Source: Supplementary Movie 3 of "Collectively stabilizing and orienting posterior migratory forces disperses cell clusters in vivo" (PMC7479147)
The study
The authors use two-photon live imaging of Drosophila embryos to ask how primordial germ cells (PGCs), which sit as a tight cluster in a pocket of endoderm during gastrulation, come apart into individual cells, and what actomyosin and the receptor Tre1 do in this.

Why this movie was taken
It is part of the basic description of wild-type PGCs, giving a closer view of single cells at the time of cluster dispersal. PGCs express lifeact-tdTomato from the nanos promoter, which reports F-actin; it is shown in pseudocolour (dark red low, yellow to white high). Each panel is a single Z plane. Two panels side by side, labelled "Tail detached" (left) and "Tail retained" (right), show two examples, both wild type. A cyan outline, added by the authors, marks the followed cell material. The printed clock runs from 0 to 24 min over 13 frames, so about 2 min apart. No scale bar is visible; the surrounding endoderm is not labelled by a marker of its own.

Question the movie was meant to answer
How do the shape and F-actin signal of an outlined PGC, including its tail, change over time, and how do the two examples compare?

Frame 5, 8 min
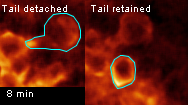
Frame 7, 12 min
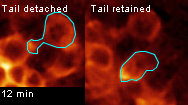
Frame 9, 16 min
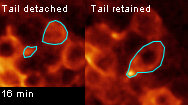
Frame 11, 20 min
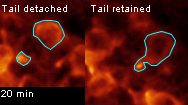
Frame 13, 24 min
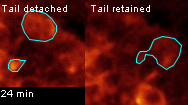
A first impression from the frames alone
The separated tail fragment stays F-actin-rich and brightens again, while the attached tail loses its F-actin. Seen: the fragment is a separate profile from frame 8, dims little, becomes clearly brighter by frames 11-12 and is still bright at frame 13. It keeps roughly its size, with no obvious swelling or break-up. The right cell's attached tail goes from a bright knob (frame 9) to nearly body level (frame 13). Established: F-actin turns over quickly, so lasting enrichment usually needs continued assembly or stabilisation. Inference: a piece with no visible nucleus may keep local Rho1 or adhesion signalling, and connection to the body may help dismantle rear actin. Alternatively, the fragment holds trapped lifeact and stable filaments, its compaction concentrates signal, or focus differs. One example of each fate.

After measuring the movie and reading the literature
Snapped-off germ cell tail stays actin-bright
In one fly embryo, one tail that snapped off a migrating germ cell stayed actin-bright for at least 10 minutes, but the claim that attached tails instead lose their actin fails: one had partly left the imaged plane and a second stayed bright.

Tests the mechanism needs cannot be run here: there is no membrane or volume reference, no Rho or myosin signal in the fragment, no photobleaching. The count is one fragment and two attached tails, all from one embryo, and one of the two attached tails goes against the claim.

Fly germ cells leaving their cluster pull the last contact with a neighbour into an F-actin-rich rear focus. The authors state that it is either carried off in a trailing tail or snapped off and left in the endoderm cavity. The reader proposed that the snapped piece then brightens again while the attached tail loses its actin.

The fragment half is seen in 1 of 1 fragment. Its mean signal rises from 232 to 297 between frames 8 and 12, then falls to 254, while its bright core shrinks.

The contrast is weaker. Both panels register onto the wild-type projection of Movie 1: two Z slices of one cluster, as the authors told a reviewer, 6 min apart in embryo time at the same printed clock. Each tail can thus be followed in another plane and in projection. The attached tail dims in projection from 0.86 to 0.35 in 8 min, then levels at 0.34. Its disappearance at right frame 13 is a plane effect: the left slice then reads 281 and the projection 245, against 128 in the outlined slice. A second attached tail, in Movie 2, stays at 0.45-0.54 for 10 min. Loss of F-actin is therefore not a property of attached tails in general. The snapped focus itself dimmed from 404 to 244 through separation.

The fragment's rise is not focus alone, since the projection rises from 244 to 349. The parent body rises in step, leaving the projected ratio at 1.05-1.19 over four frames. Against an optical reading, regional medians stay flat or fall, so the shared rise is unexplained and could be coincidence. The in-plane ratio of 1.75 at frame 12 favours the fragment, but lies beyond Movie 1 and cannot be checked in projection.

Separation looks genuine: the straight-line projected signal between the pieces reaches background.

What stands is that one apparently severed tail keeps an F-actin-rich signal for at least 10 min. The snapping off of a focus is the paper's own statement; only this fragment's time course was not found there. Self-sustained assembly in the fragment, or dismantling by the body, is untested. Summed volumes with a membrane reference would test it; the reporter construct also encodes tdKatushka2-CAAX, which might serve.

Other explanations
1. Continued Rho1/adhesion-driven assembly in the fragment (about 10-15%). For: bright at least 10 min after separation; rise also in projection without a regional rise. Against: parent body rises in step; one fragment. Its required tests (volume-summed ratio to a reference, Rho or myosin sensor, photobleaching) cannot be run on these files.
2. Compaction of trapped filaments or reporter (about 35%, can add to others). For: half-maximum core shrinks from 111-141 to 51-79 px as the peak rises. Against: background-subtracted in-plane sum also rose from 22.8 to 35.2 (frames 8-11) before falling to 29.2; material moving into plane could explain that.
3. Overlap with or uptake by a neighbour (about 15%). For: late frames lie near the bright cluster edge and a ring-shaped profile in projection. Against: it remains a separate local maximum; the surrounding median falls.
4. Local optical or depth change (about 15%). For: body and fragment rise together. Against: regional medians flat or falling.
5. Connection to the body dismantles rear actin (about 5%). For: one tail declines in projection. Against: the second attached tail does not, and the first levels off at 0.35-0.34.
6. No true detachment (about 10%). Against: projected line signal reaches background. A thin or curved neck is possible.

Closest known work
PMC7479147 (opened, the source): nearest. Same focus, same two fates, same cells. What is left as new is only the intensity time course of one fragment after separation.
PMC9536838 (opened, passages): C. elegans PGC lobes are cannibalised and digested by endoderm. Same: germ cells lose a part beside endoderm. Differs: programmed, organelle-filled lobes; no F-actin time course in the passages read.
PMC4542285 (opened, passages): Drosophila PGCs with reduced Neurl4 appear to bud off Vasa-positive vesicles. Same: PGC pieces detach. Differs: mutant, stained images, from blastoderm stage.
PMC6863396 (not opened; listing only): RhoA-ROCK rear retraction in cells in matrix.
PMC7842913 (not opened; abstract only): failed rear retraction with cell fragmentation caused by a Bartonella effector.
PMC11473597 (not opened; abstract only): migrasomes on retraction fibres, a different structure.

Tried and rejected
Matching the pseudocolour to matplotlib maps to recover linear intensity failed (best residual 12 levels). Frame-13 automatic segmentation in a check was wrong, and a check mislabelled the frame-13 body; checks give the fragment. Bleaching: Movie 1 medians flat (0.164-0.168, frames 17-24), 95th percentile slightly down (0.455 to 0.421), so it does not explain a rise. Regional optical gain, which I first favoured for the shared rise, is not supported by regional medians. Focus drift alone is rejected for the fragment (projection rises). Tracking other bright spots in Movie 1 gave one spot at the edge falling 0.54, 0.50, 0.42, 0.42 over frames 21-24 and others whose tracks jumped; their identity as tails or fragments is unknown and they are not counted. Movies 5, 8 and 12 were viewed for fragments; none could be followed.

